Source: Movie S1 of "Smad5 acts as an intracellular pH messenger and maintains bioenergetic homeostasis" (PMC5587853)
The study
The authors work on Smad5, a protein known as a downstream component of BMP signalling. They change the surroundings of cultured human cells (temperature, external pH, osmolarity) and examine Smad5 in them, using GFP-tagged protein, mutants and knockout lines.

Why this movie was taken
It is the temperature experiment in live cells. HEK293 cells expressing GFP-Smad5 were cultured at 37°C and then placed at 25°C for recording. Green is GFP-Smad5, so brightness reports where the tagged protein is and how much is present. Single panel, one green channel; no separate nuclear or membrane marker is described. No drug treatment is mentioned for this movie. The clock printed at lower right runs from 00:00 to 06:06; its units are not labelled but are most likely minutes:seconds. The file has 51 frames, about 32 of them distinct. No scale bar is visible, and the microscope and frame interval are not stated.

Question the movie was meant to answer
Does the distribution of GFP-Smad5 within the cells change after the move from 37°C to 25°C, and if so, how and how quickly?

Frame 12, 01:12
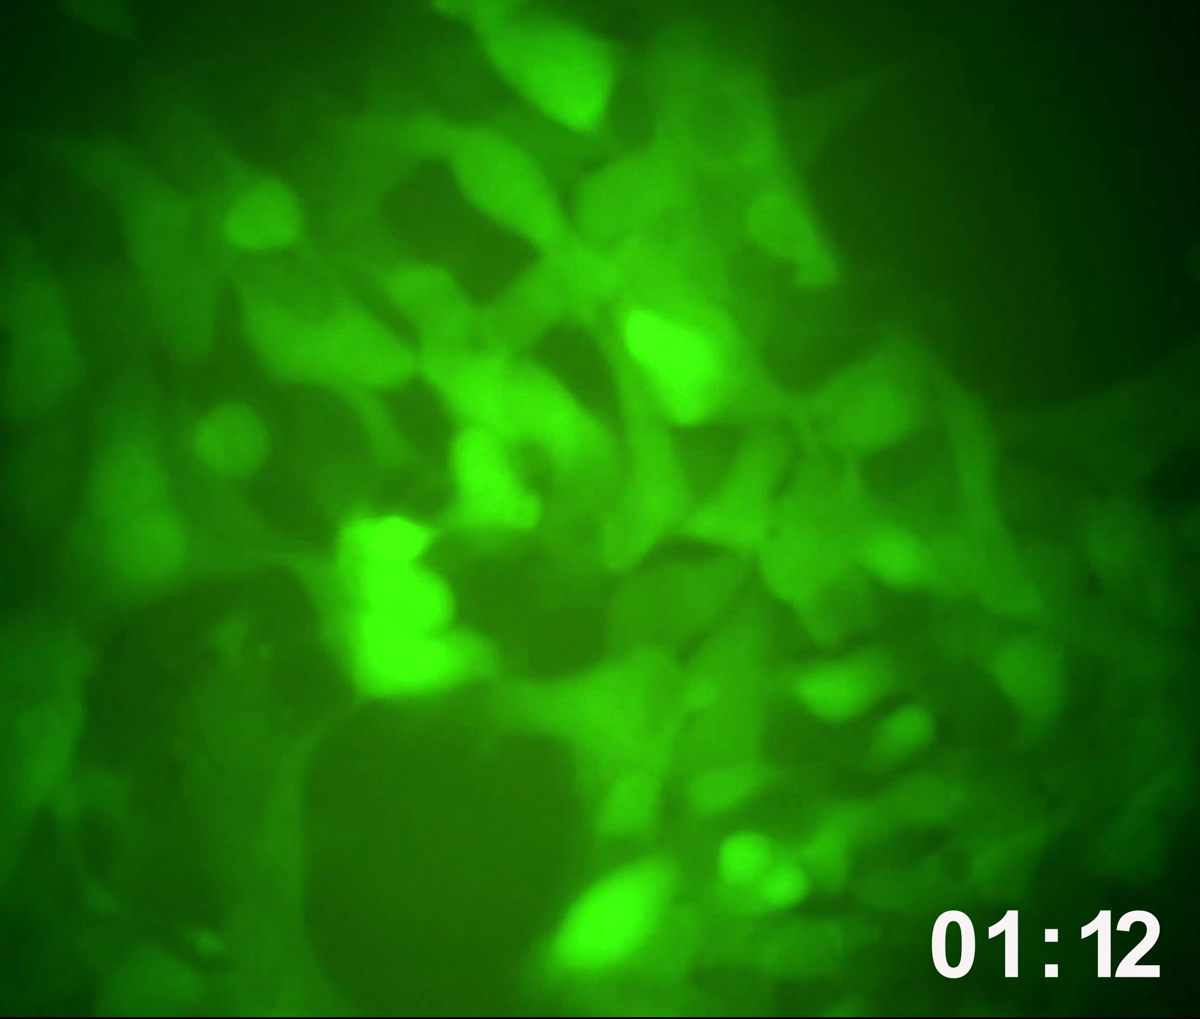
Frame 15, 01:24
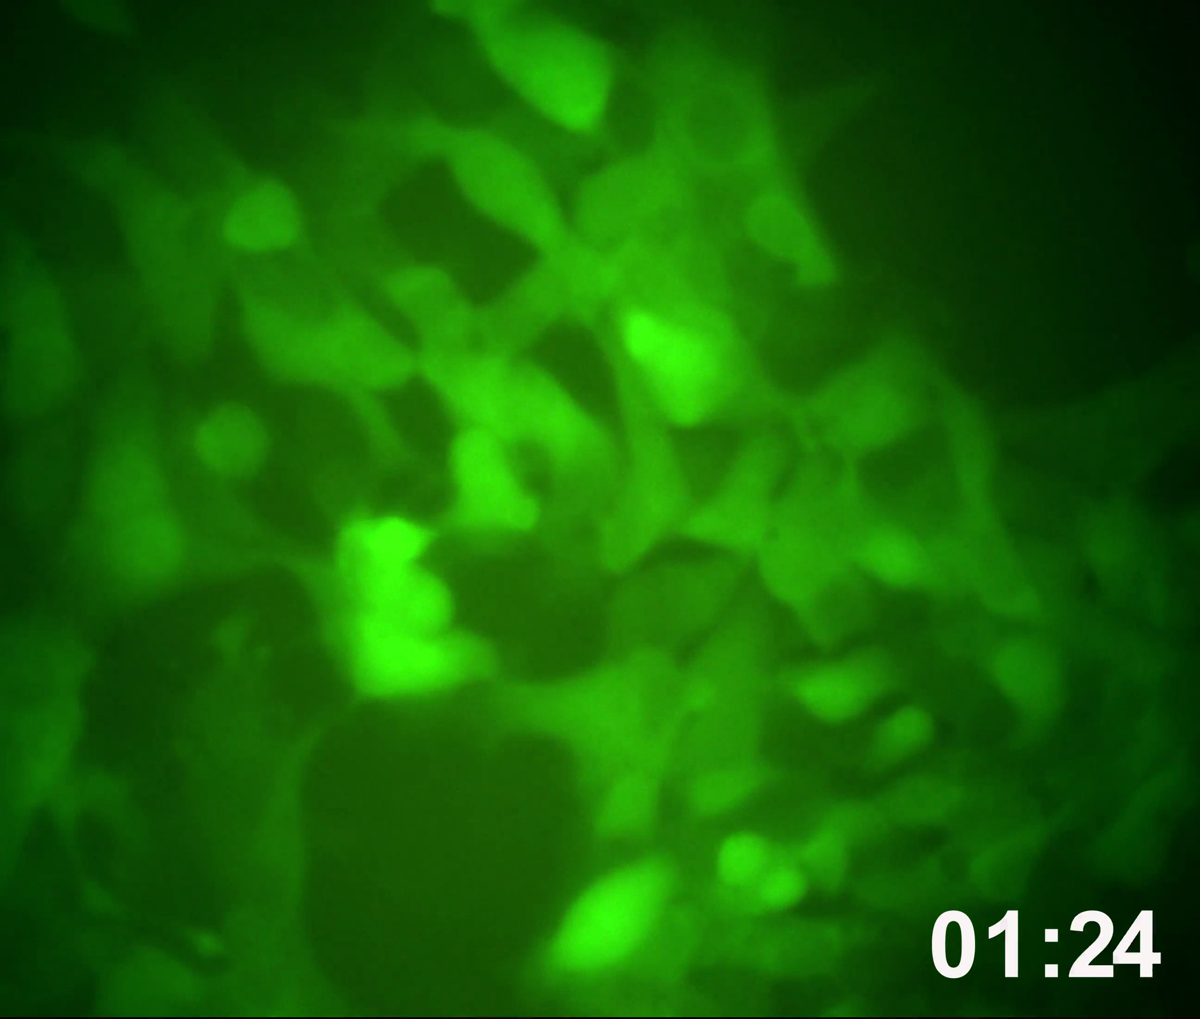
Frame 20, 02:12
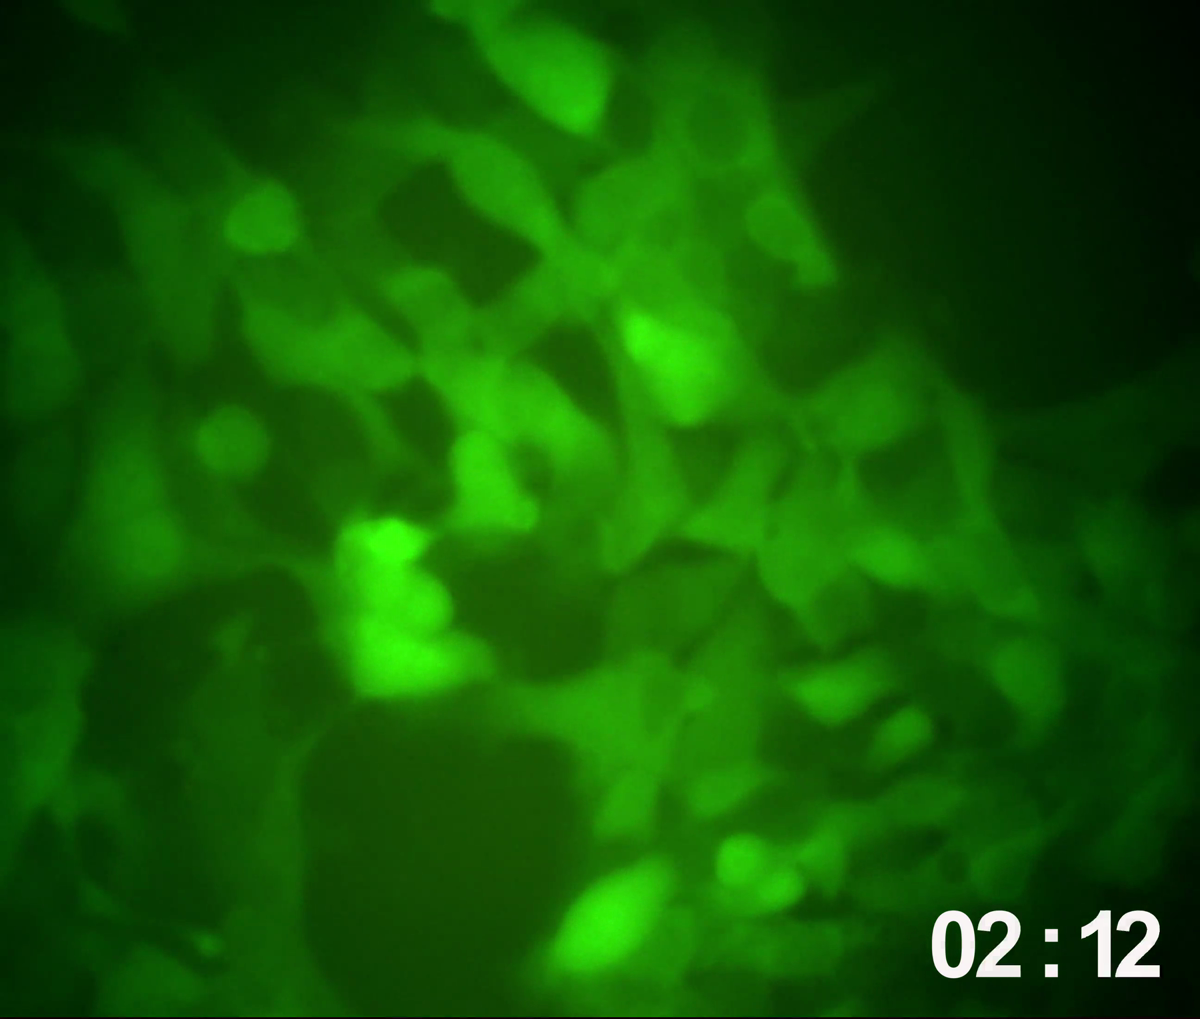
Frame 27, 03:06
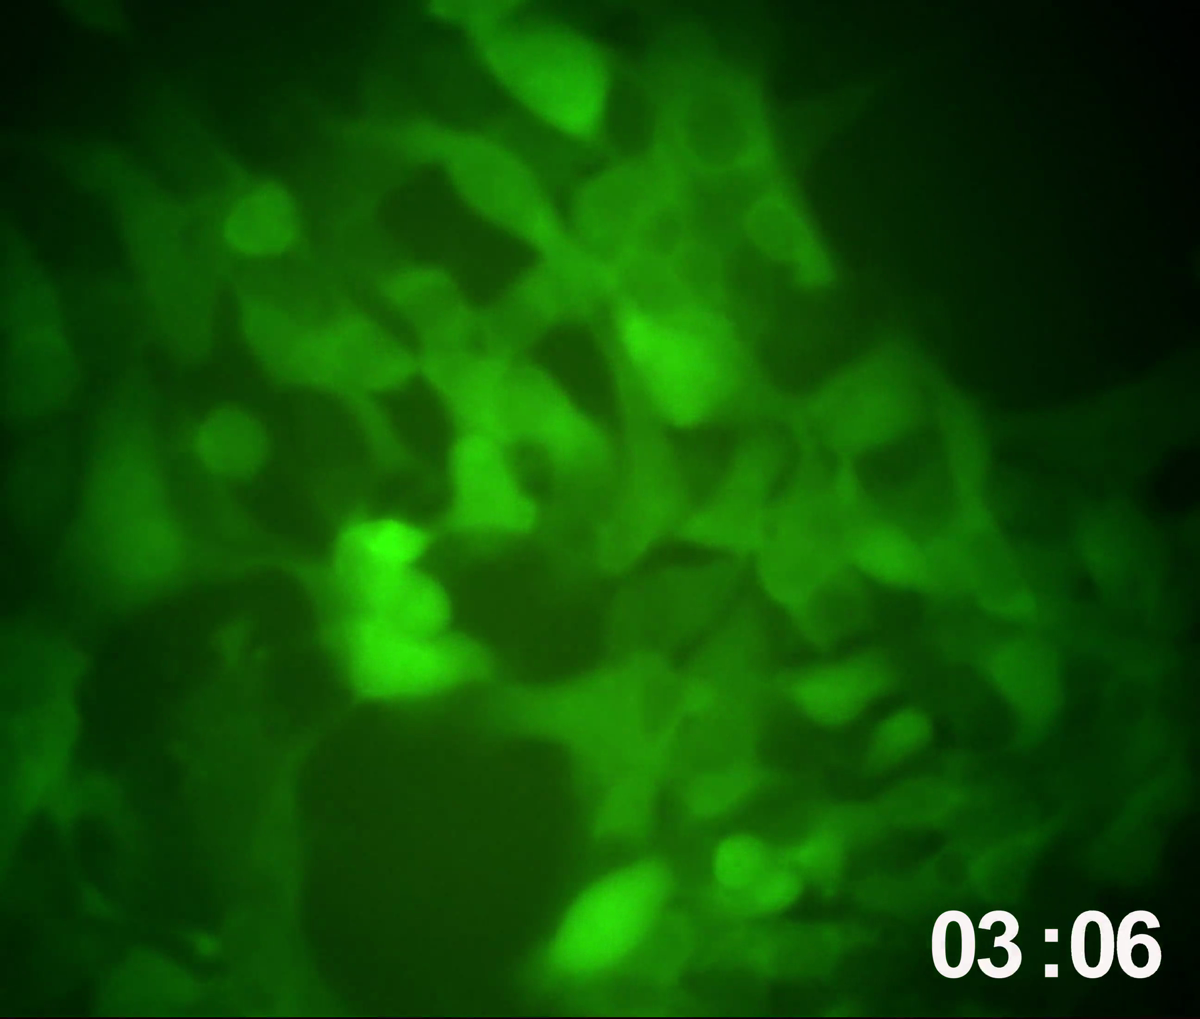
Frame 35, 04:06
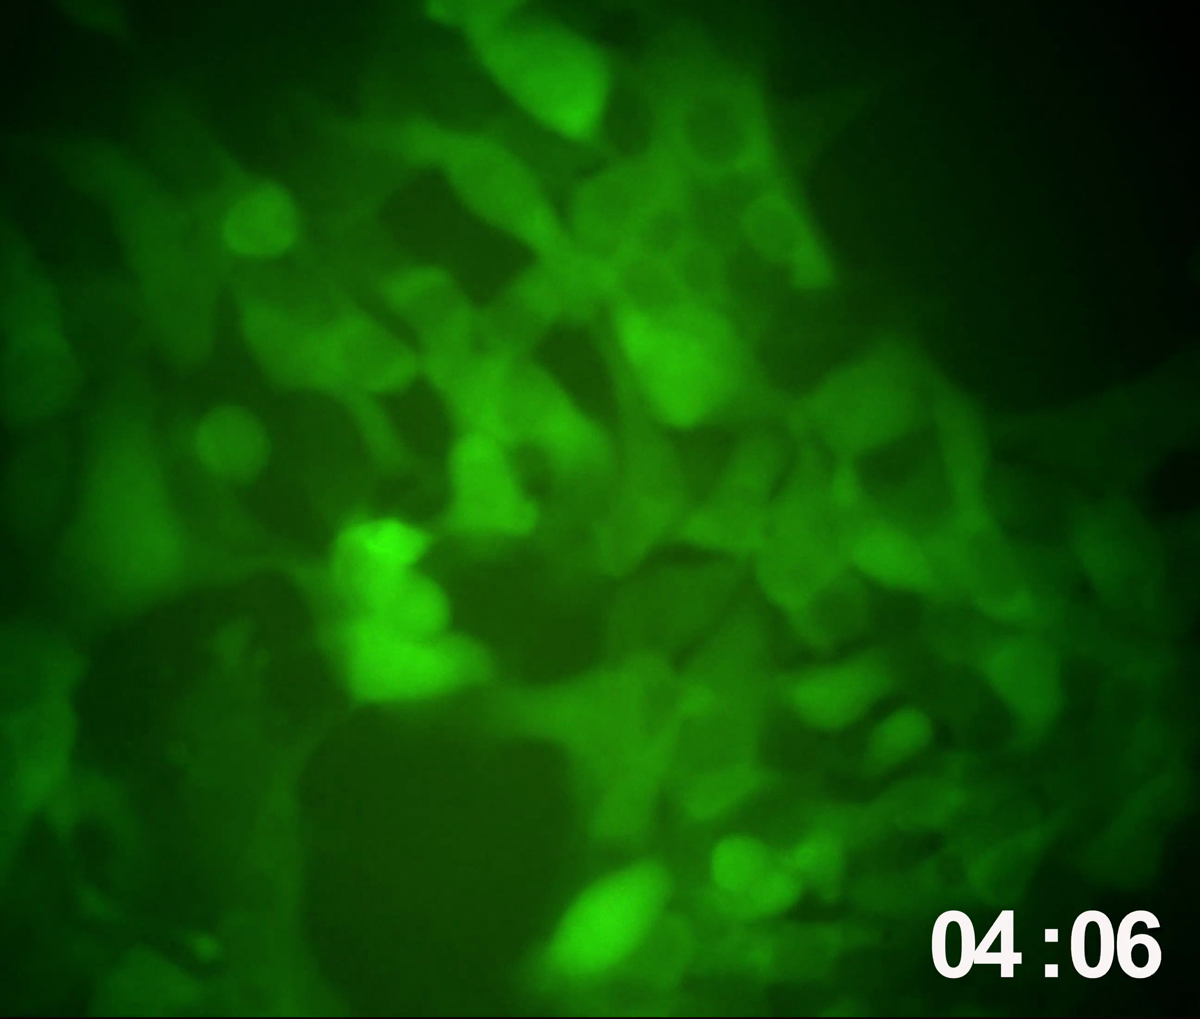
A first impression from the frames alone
Cells with opposite starting patterns move the same way: bright nuclei fade to even, and even cells develop dim nuclei. Seen: nuclei that start brighter than their cytoplasm blend into it, while initially even cells develop round dim nuclei with brighter surrounds, over the same period and without gross shape change. Haze loss could reveal dim nuclei but should make bright nuclei stand out more, so both changes together favour a real net shift of GFP-Smad5 out of nuclei. Inference: cells may shift by a similar factor from different set points rather than switch to one common end state. That would suit a graded change in import, export or retention.

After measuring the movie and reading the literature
Cooling moves Smad5 out of most nuclei
On cooling, tagged Smad5 drops in the nucleus relative to the cytoplasm beyond what image fading explains in 12 of 16 hand-picked nuclei, so some bright nuclei become even and some even cells develop dim nuclei; this is the paper's main result, and an equal shift in every cell is not shown.

Two tests the claim needs could not be run: this movie has no GFP-only or 37 C run, and no optical sections. An unselected automatic test of blobs showed no net direction, but it also failed to recover clearly the acid change visible by eye, so I give it no weight. The counts below come from hand-picked nuclei.

Smad5 shuttles between nucleus and cytoplasm. The first reader saw bright nuclei become even while even cells developed dim nuclei, and suggested one direction of travel, perhaps by a similar factor.

The direction holds. After drift removal, raw nuclear/cytoplasmic ratio fell in 15 of 16 nuclei between frames 3 and 51. The image also loses contrast generally: 7 of 8 cell-gap controls lost 22-47%. Beyond that loss, 12 of 16 nuclei clearly shifted, one was marginal, and three, all strongly bright at the start, were not separable from fading or did not fall. Of 8 bright starters, 5 became level or dimmer, including the small lower pair; all 3 near-even nuclei, including the outer tapering cell, became dimmer. The broad upper cell deepened but was already slightly dim. Haze or bleaching cannot reverse which compartment is brighter, which happened in four nuclei. The basic and hypertonic movies agree in 6 of 7 nuclei, and acid gives the opposite in 4 of 4; hypotonic looks opposite by eye.

The similar-factor idea is not supported. Rank order persists (rho 0.88), but the slope of 0.85 leans on the same three nuclei that cannot be separated from fading. In the other 13 it is 0.55, and bright starters fall further (rho -0.69, p 0.01). Widefield thickness would also preserve rank. Ratios were still falling at the end, so a shared end state cannot be judged either.

Cause is untested in this movie. The paper supplies it: GFP alone and Smad1 do not move (Fig. S1D, S2B), and leptomycin B or export-signal mutation stops the shift (Fig. 1H, J). It plots the graded mean (Fig. 1A), shows even cells developing dim nuclei (Fig. S1D) and bright mutant nuclei blending to even (Fig. S4), and repeats the cooling shift in Fig. S5 and S6. The nearest other paper opened, PMC12494554, uses the continuous ratio as a pH readout. What remains is a per-cell plot of start against end ratio, which needs sections and a nuclear marker. Real, but ordinary.

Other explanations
General contrast loss from haze, focus or bleaching: real, removing 22-47% of cell-gap contrast in 7 of 8 controls. It may fully explain N14 and N21; N17 shows no export at all. As cause of the whole result about 3%: a scale loss cannot reverse a sign or deepen a dim nucleus, and the pair lost 95-104% of its contrast against 22-47% in those controls.
Focus drift or flattening that changes nuclear against cytoplasmic thickness: about 5% as main cause, more for single cells such as the lower pair. Against: reversal in acid, GFP alone stable in Fig. S1D. Not excluded in the movie itself, because there are no sections.
Selection of nuclei by their final look: inflates the count; not excluded. It does not explain the lower pair, N2 or N19, which were visible as bright at the start.
Switch to one common end ratio: about 20% for the cell-to-cell pattern; rank persists, but no plateau was reached and thickness mimics persistence.
Unequal response, larger where nuclei start brighter: about 60%; fits the 13-nucleus slopes of 0.55-0.78 for start frames 3 and 12, with regression to the mean not excluded.

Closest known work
PMC5587853 (source, opened): same cells, cooling and direction, graded mean ratio and controls. What is left: per-cell start against end ratio, which this movie cannot settle.
PMC12494554 (opened by passages), nearest other paper: calibrates eGFP-Smad5 N/C against cytosolic pH in HEK293FT and HeLa as a continuous curve and reports differences between and within cell types. Same: continuous readout, cells with different ratios. Differs: pH rather than cooling; in the passages read, no per-cell trajectories.
PMC6440972 and PMC3292837 (abstract openings only, not opened): single-cell SMAD2/4 translocation after TGF-beta; review of Smad traffic.

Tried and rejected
Automatic, unselected blob test in all five movies: no net direction in the main movie, and sign counts did not clearly recover the acid change seen by eye, so it does not count either way. Cell-gap contrast control: removed three nuclei from the evidence. Haze subtraction at 0, 50 and 80%: direction kept in 15 of 16 from frame 3, size nearly doubles, so fold changes are not reliable. Leaving out three extreme nuclei: slope 0.85 to 0.55, equal factor downgraded. Region jitter: not the cause. Exceptions: N17 no fall; one bright nucleus in the basic movie +0.39 to +0.37. Literature searches for a conserved fold change gave nothing on Smad5.

